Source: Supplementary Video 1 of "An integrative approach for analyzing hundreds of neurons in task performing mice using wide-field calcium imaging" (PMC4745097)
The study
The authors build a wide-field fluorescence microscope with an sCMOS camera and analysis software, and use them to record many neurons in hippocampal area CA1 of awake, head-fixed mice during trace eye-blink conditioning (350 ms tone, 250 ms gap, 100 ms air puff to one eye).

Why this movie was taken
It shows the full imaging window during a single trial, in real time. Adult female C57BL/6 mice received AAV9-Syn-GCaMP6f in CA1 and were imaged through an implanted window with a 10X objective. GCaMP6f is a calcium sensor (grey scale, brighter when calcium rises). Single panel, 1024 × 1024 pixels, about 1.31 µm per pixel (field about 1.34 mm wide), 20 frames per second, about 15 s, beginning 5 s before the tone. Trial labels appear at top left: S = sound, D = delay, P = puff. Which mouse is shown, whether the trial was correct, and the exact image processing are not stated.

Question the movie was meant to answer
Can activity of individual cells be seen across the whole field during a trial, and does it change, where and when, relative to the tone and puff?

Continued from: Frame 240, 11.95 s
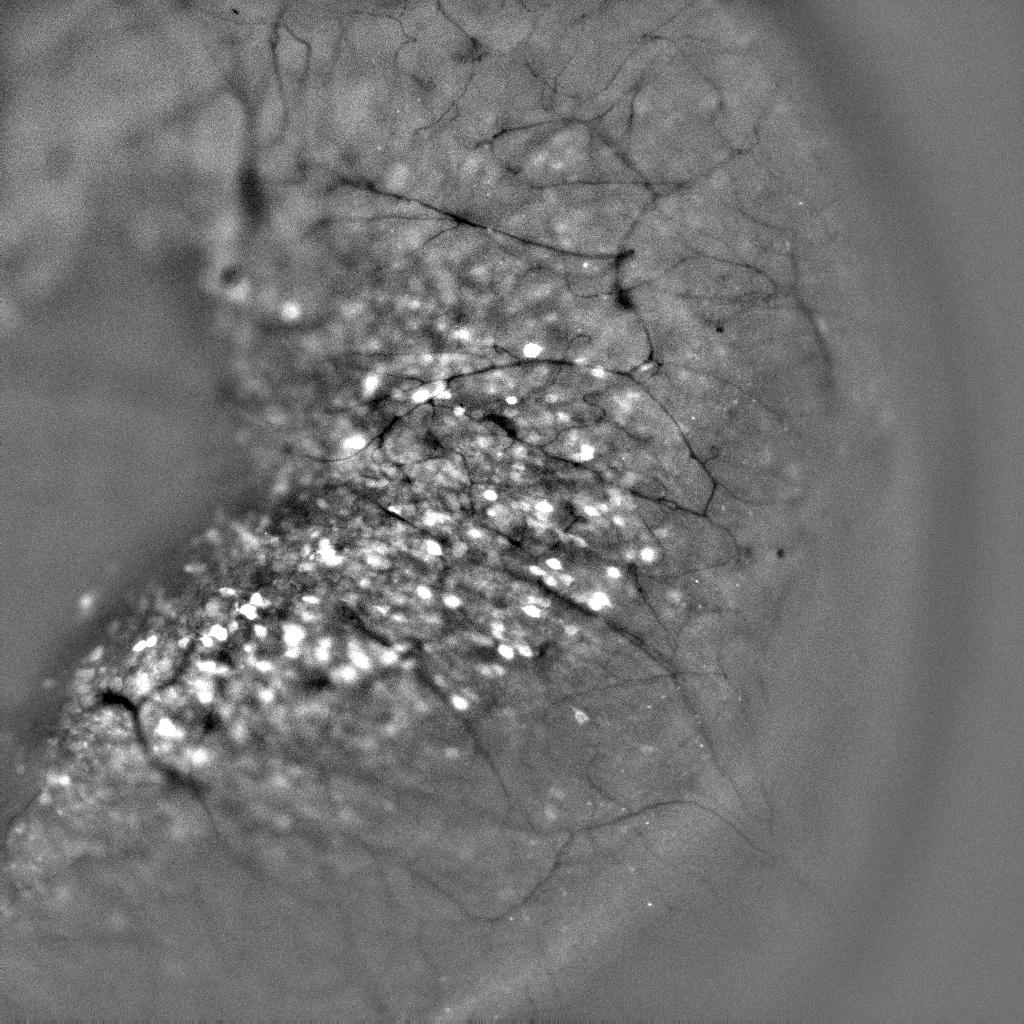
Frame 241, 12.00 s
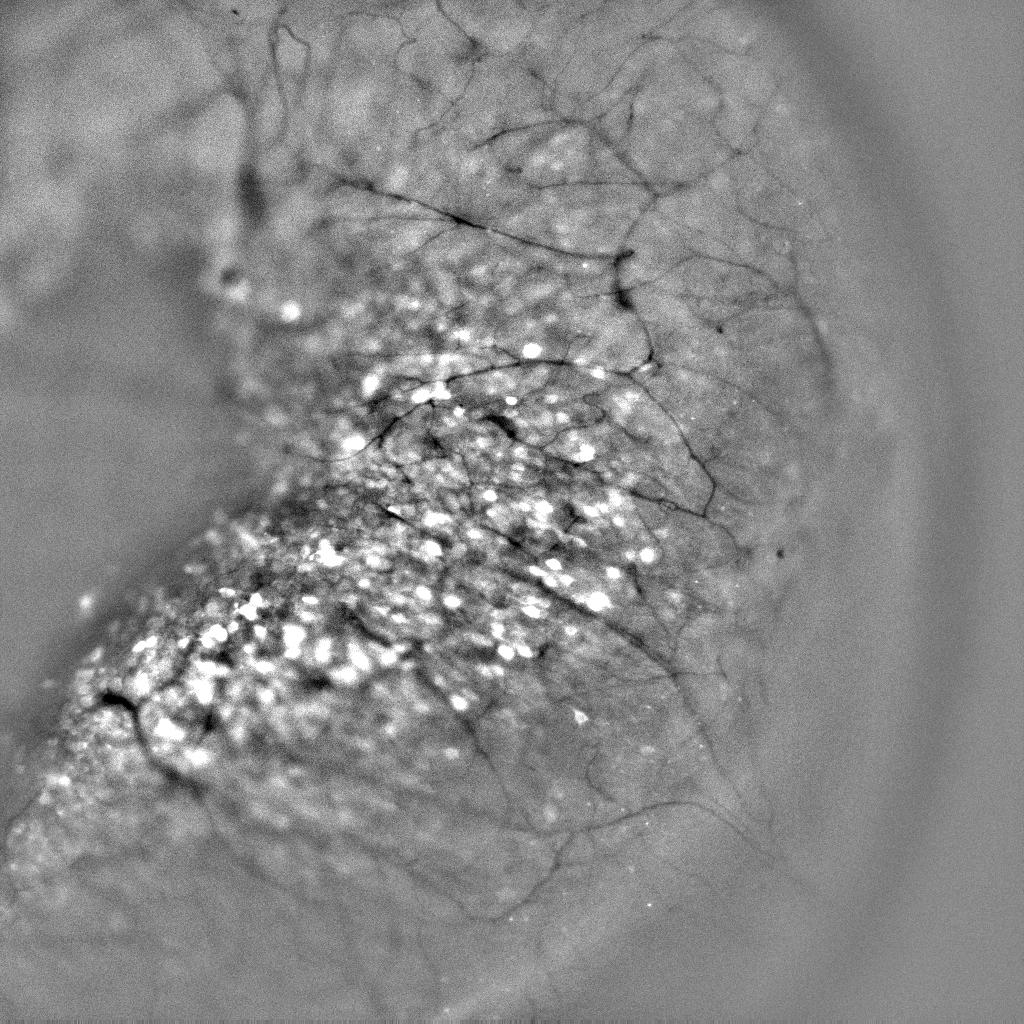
CA1 receives a further pulse of shared drive on top of the third volley, so the plateau at 11.95 s was probably only a pause, though one 50 ms step cannot show which cells will follow. Blurred somata and haze along and below the lower edge of the dense band and near the forked vessel brighten together, in nearly the same pattern as the onset at 11.70 s. The earlier volleys began the same way, and GCaMP6f can start to rise this quickly before sharp somata reach their peak. The very brightest cells change little because they are at the display limit.

A large part of the gain is not local: the whole view, including the cell-free margin outside the tissue, lightens by about as much as at 11.70 s. It may be summed fluorescence spread by scattering or processing; a change of illumination alone would not add the extra haze within the band. Vessels below the band darken again, most likely shadowing the brighter tissue around them, and the streaks there may be neuronal processes becoming active. Continued growth in separate somata would favour renewed firing.

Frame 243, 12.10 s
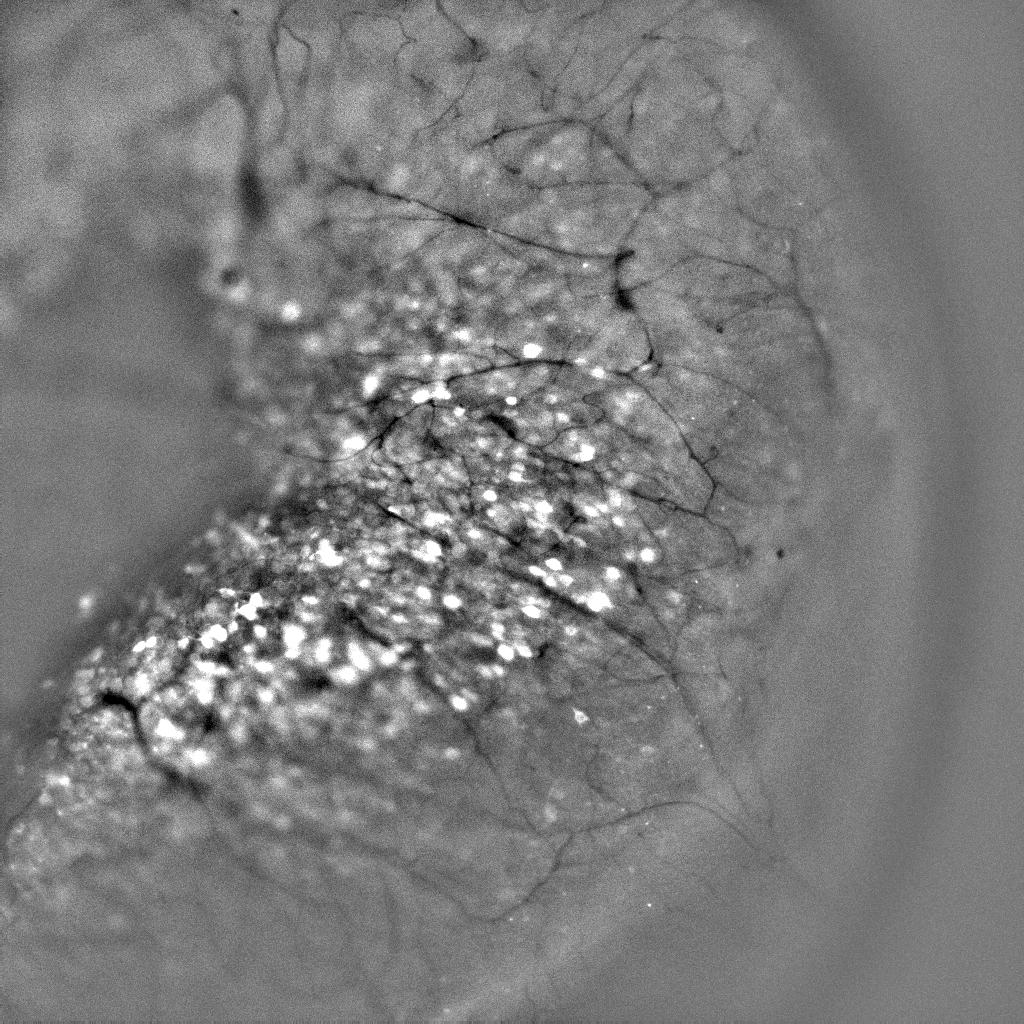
CA1's renewed pulse is brief at the population level, and its first cellular followers are appearing. The haze along and below the dense band is weakening by 12.10 s, and the even lightening of the whole view has lost about a third of its height since 12.00 s. Both fade quickly, as after the earlier volleys, which fits GCaMP6f following a short shared drive rather than a step in illumination; because the cell-free margin darkens too, the fall cannot be read simply as neuropil calcium.

The somata recruited from 11.70 s mostly stay bright along the lower edge and around the long straight vessel. Their calcium is probably still being cleared, or GCaMP6f is still releasing it; continued spiking is possible but not needed to explain so short a hold. A small soma below the short dark vessel segment stands out more by 12.10 s, another in the tone-period cluster rises from about 12.05 s, and two at the band's sparse upper end have begun to climb. These late gains against a fading background suggest that the second pulse draws in extra neurons, though their number is still small.

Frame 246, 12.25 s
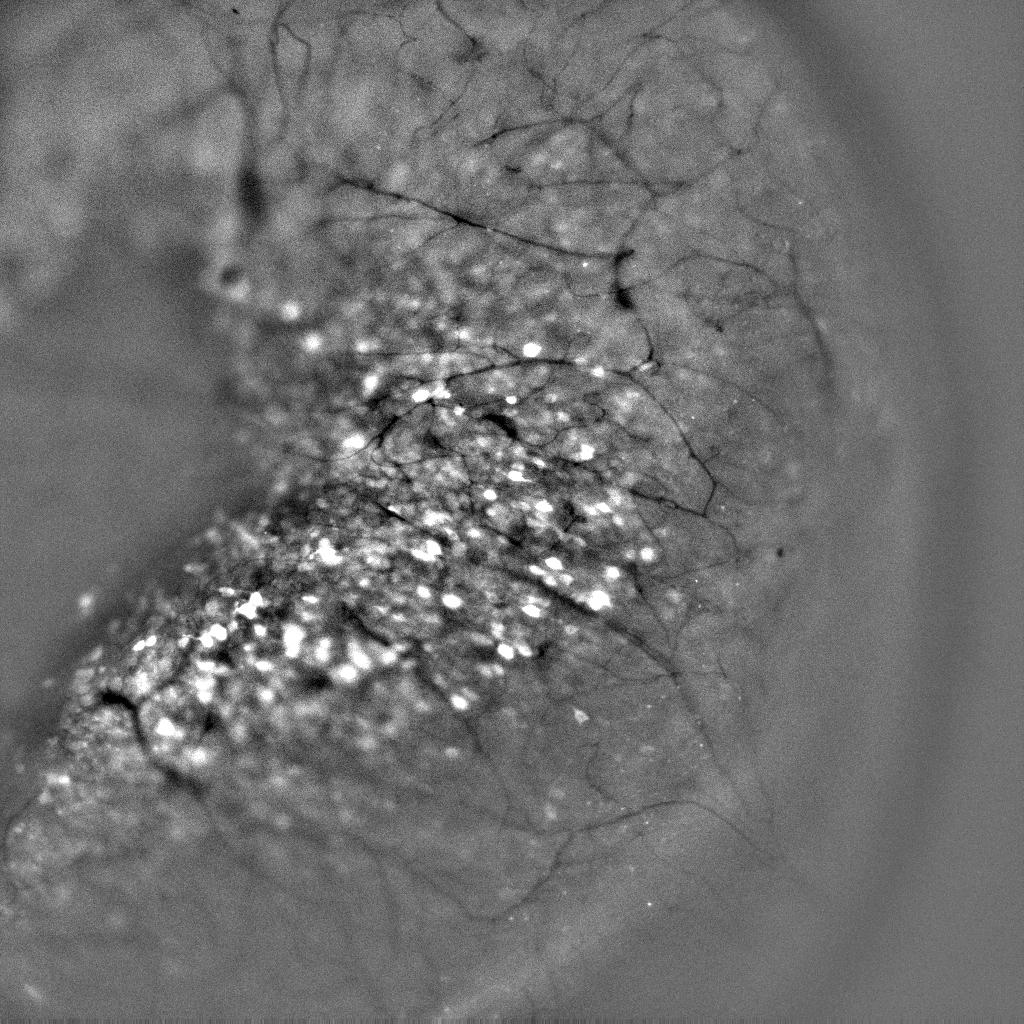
CA1 begins to recover from the third volley at the population level while a late group of neurons joins it. At the sparse upper end of the dense band, two somata climb in parallel from about 12.05 s and stand out clearly by 12.20-12.25 s. Elsewhere, about ten more brighten over the same 200 ms, including one just below the arching vessel, several in mid-band and two in the tone-period cluster. Their shared onset, just after the pulse at 12.00 s, favours late recruitment by that drive over private input to each cell. In every case the rise over several frames fits calcium entering during a burst as GCaMP6f catches up. A bright neighbour of the upper pair holds steady or dims, so a local background change is unlikely.

Meanwhile the haze and many somata along the lower edge weaken gradually, and the isolated cell below the band begins to dim. Calcium clearance probably now outpaces entry in most cells, as expected once a brief shared drive has ended, while a minority keeps bursting. Many of the brightest somata still change little, partly because they remain near the display limit.

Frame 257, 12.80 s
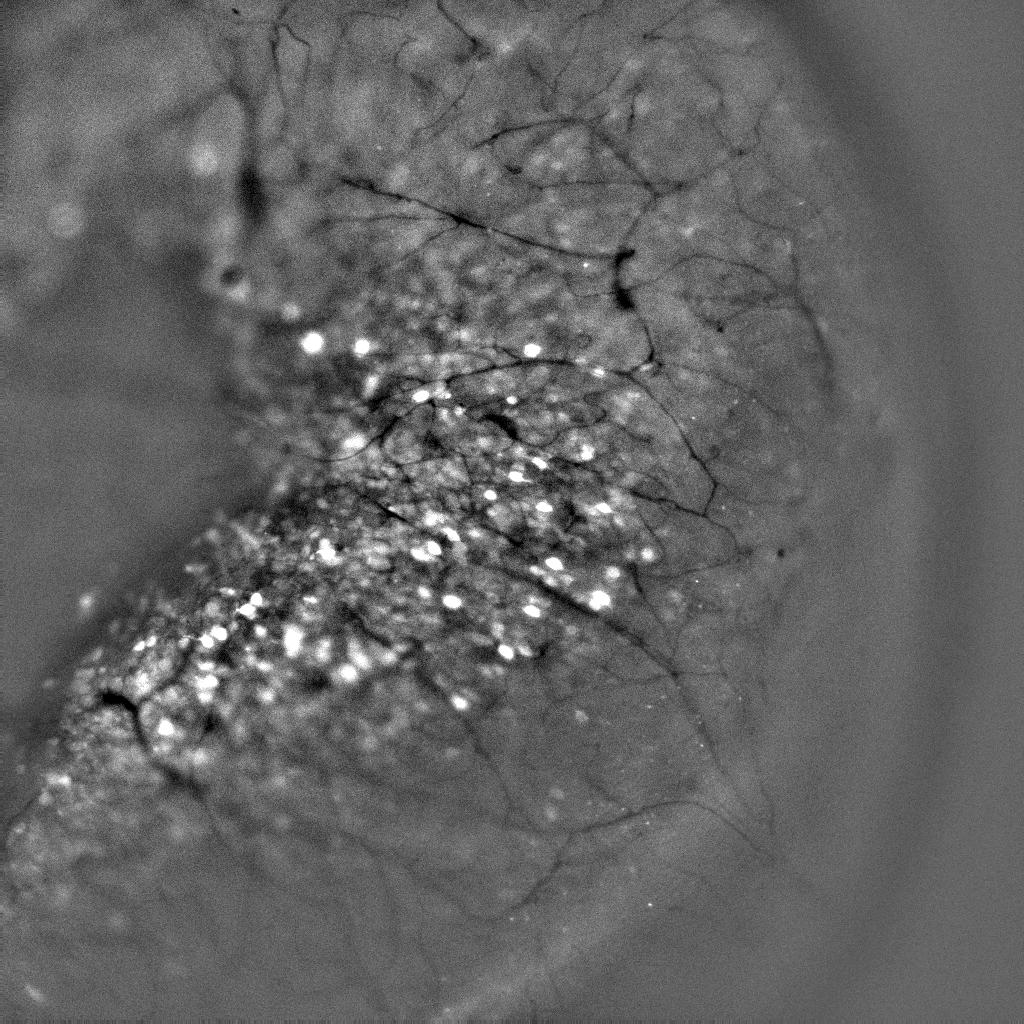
CA1 continues to clear calcium from the third volley while the late-recruited neurons reach and hold their peak. The two somata at the band's sparse upper end, both already bright at 12.25 s, gain further to about 12.50 s and stay bright at 12.80 s, suggesting strong or repeated bursts, while their bright neighbour fades. Two blurred round spots in the defocused region beyond emerge by 12.60 s, probably out-of-focus neurons joining in. The upper pair rose together, so a small shared input is likelier than coincident independent firing, though two cells cannot settle it.

In the dense band, most volley signal wanes: the haze and several lower-edge somata dim, and the isolated cell below loses about half its signal. Yet one soma below the short dark vessel segment remains prominent, and a member of the tone-period cluster, rising since about 12.20 s, peaks near 12.60 s with no stimulus present. Recovery therefore overlaps late firing, and cells active around the tone can be re-engaged internally. Some vessels sharpen, but a depth shift poorly explains such opposite changes among neighbours.

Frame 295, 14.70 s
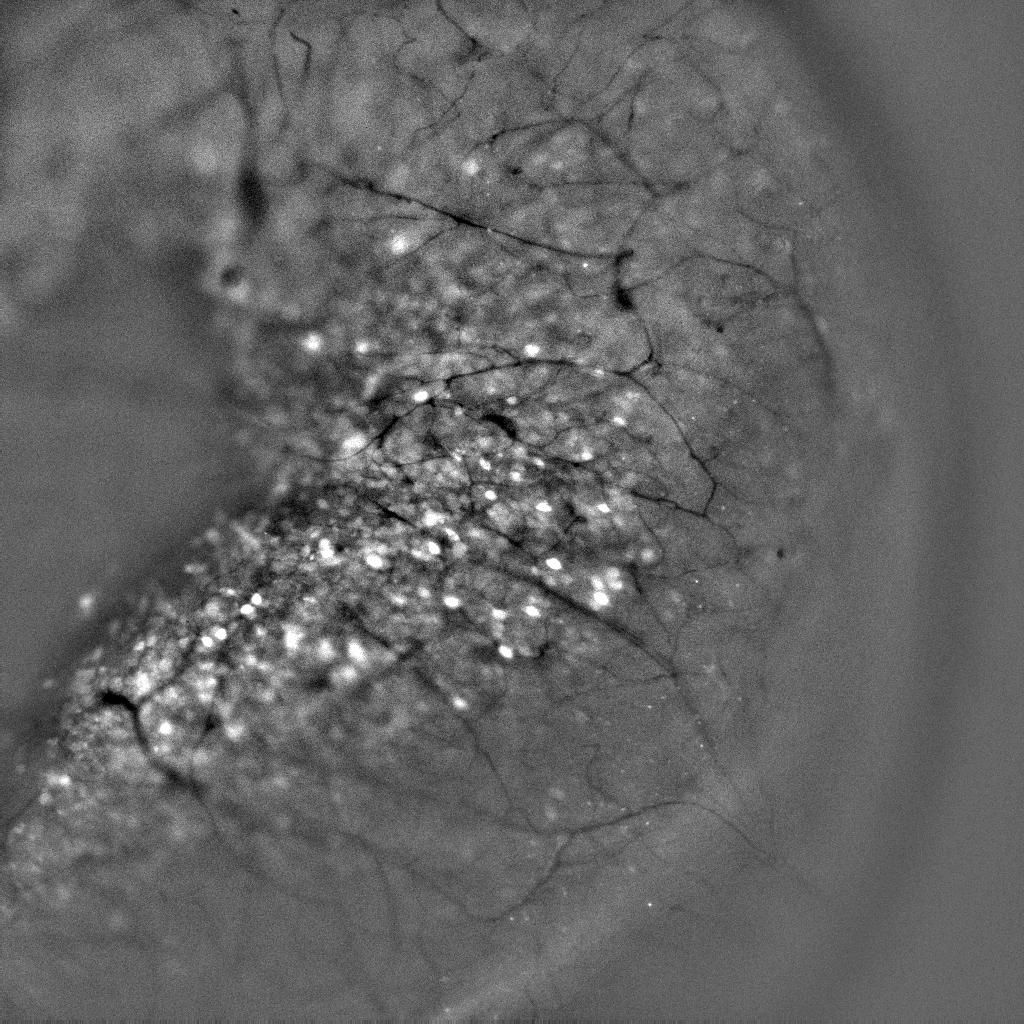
CA1 finishes clearing the third volley's calcium, then recruits another scattered ensemble about nine seconds after the puff. The soma at the band's sparse upper end fades gradually from about 13.45 s, as do many somata along the lower edge. The two blurred round spots beyond also fade, supporting their reading as out-of-focus neurons. Clearance lasting over a second again suggests strong or repeated bursts.

The decline is not silent: one neuron beside the long straight vessel stands out by about 13.75 s and stays bright. Then, between 14.40 and 14.70 s, two somata flanking the long upper vessel light up from quiet, along with single cells beneath the arching vessel, in mid-band and along the lower edge. Without a comparable rise in haze, this resembles the sparse event near 9.80 s, probably another shared internal or arousal-related input. Vessel sharpness also changes, but focus alone poorly explains such scattered brightening.

Single-cell activity is therefore visible across the field, but its recurrence outside the stimuli means this trial cannot establish tone- or puff-specific coding.

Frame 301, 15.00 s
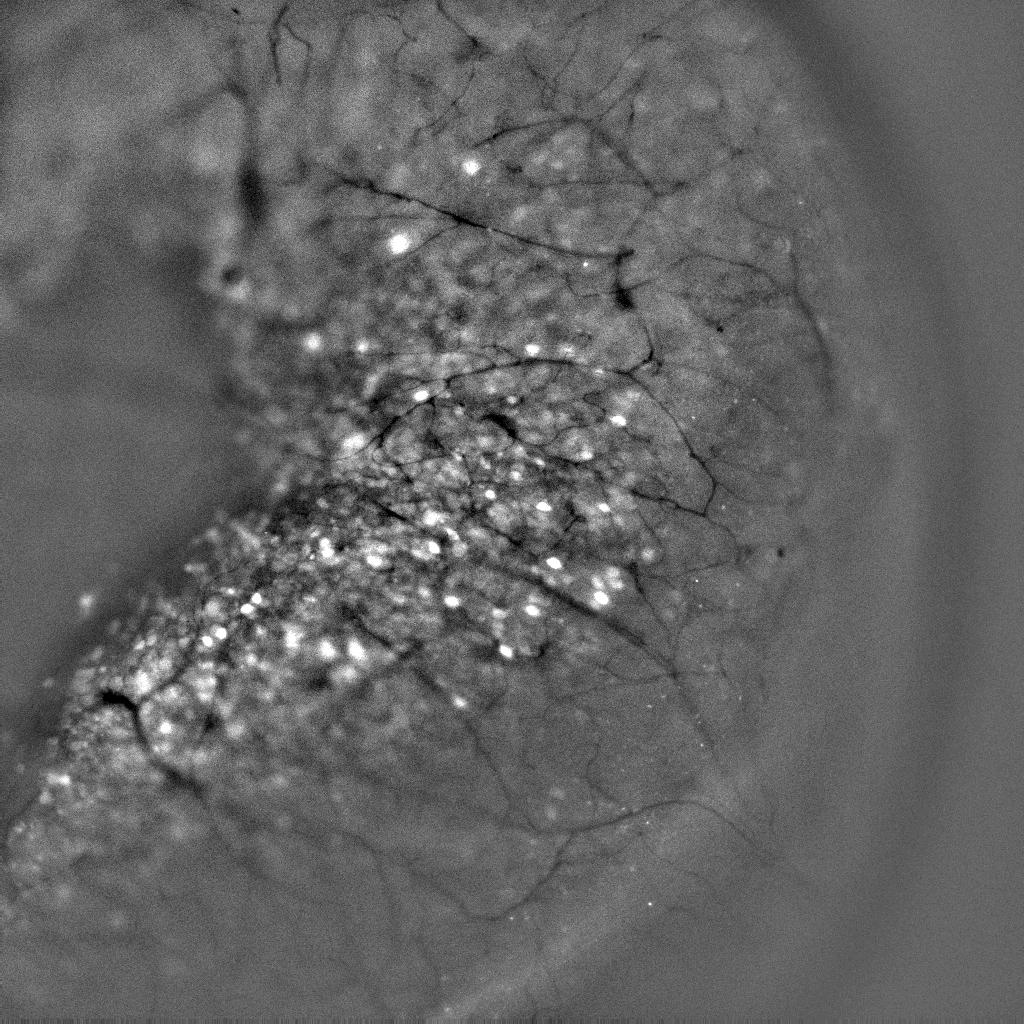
CA1 ends the recording still active, as the scattered ensemble recruited by 14.70 s strengthens rather than growing into a broad volley. The two somata flanking the long upper vessel brighten further, mostly by about 14.85-14.90 s, then roughly level off and stay bright at 15.00 s. A neuron inside the far limb of the arching vessel follows a similar course, and one soma along the lower edge of the dense band also gains. GCaMP6f is probably still catching up with calcium from brief bursts, perhaps with added spikes; the plateau does not require continued firing.

Other neurons move the opposite way. A few small somata below the short thick vessel dim, probably as calcium is cleared, while many neighbours hold steady and the haze does not rise. This favours selective recruitment, by shared or coincident inputs, over a network-wide drive. Fine vessels again change sharpness, so a depth shift may contribute, but the progressive gain in isolated, widely separated somata supports the earlier reading of firing.

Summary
CA1 neurons fire, calcium enters through voltage-gated channels, and GCaMP6f brightens; pumps and exchangers then clear calcium, so fluorescence outlasts spiking. In this trial, the network alternates sparse firing, shared recruitment and recovery. A few neurons fire separately from about 0.7 to 1.65 s. A broad volley starts as haze at 1.75 s, recruits the dense band by 1.90 s, narrows to selected somata by 2.20 s and fades over more than a second. Another ensemble, around the arching vessel, lights up by 3.80 s. A compact cluster activates during the tone, mostly from 5.10-5.25 s, persists past the puff and fades unevenly by 7.90 s. Without further stimuli, a scattered group lights up by 9.80 s, broad volleys begin at 9.85 and 11.70 s, a second pulse at 12.00 s draws in about a dozen more somata, and another scattered group closes the movie at 14.70-15.00 s. Common excitatory drive, shaped by inhibition, probably produces the volleys. Its source, perhaps CA3, movement or arousal, is not visible.

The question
The movie answers partly. It clearly shows single-cell activity across the field where neurons are labelled and in focus: somata brighten and fade beside unchanged neighbours (4.10, 12.25, 15.00 s), although blur merges cells in dense regions and the brightest are clipped. During each volley the whole view, even outside the tissue, lightens and fades together, so only brightness above that background reports local calcium. Activity also changes around the stimuli: a local cluster below the short thick vessel is quiet at 5.05 s, half risen at 5.25 s while the tone still sounds, and level by 5.70 s, so the puff did not start it. A tone response is likely: Supplementary Video 3, a second trial of the same tissue, shows a patch overlapping this cluster's edge brightening from about 5.2 s. Two trials are not proof, because comparable or larger events occur before the tone (1.90, 3.80 s) and long after the puff (9.80, 9.85, 11.70 s). Slow sensor decay also obscures gap-specific firing. Many repeated trials are needed.

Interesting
First, the broad volleys at 1.75, 9.85 and 11.70 s recruit overlapping regions: the lower edge of the band, the forked vessel and the long straight vessel. About half the somata in one join another, slightly more than expected from their location alone, while tone-cluster cells mostly stay out. This could be a recurring assembly, perhaps during sharp-wave ripples. The regional recurrence is fairly certain, the cell-level recurrence modest, the ripple link speculative. Simultaneous field recording, movement tracking and many more volleys would test them.

Second, the scattered event near 14.70 s lacks the volleys' haze, and the one near 3.80 s recruits almost none of their cells. The burst at 9.80 s is sparse too, but leads straight into a volley. They could reflect different inputs, or merely weaker drive; confidence is moderate. Two-photon imaging with neuropil separated from somata, while silencing CA3 or entorhinal input, could distinguish these.

Third, an isolated, angular cell below the dense band brightens with all three volleys, most strongly from 11.70 s, and has lost about half its signal by 12.80 s. It could be an interneuron recruited by the volleys, or a displaced pyramidal cell; its activity is likely, its identity uncertain. Interneuron-specific labelling and depth-resolved imaging would identify it and exclude focus shifts.

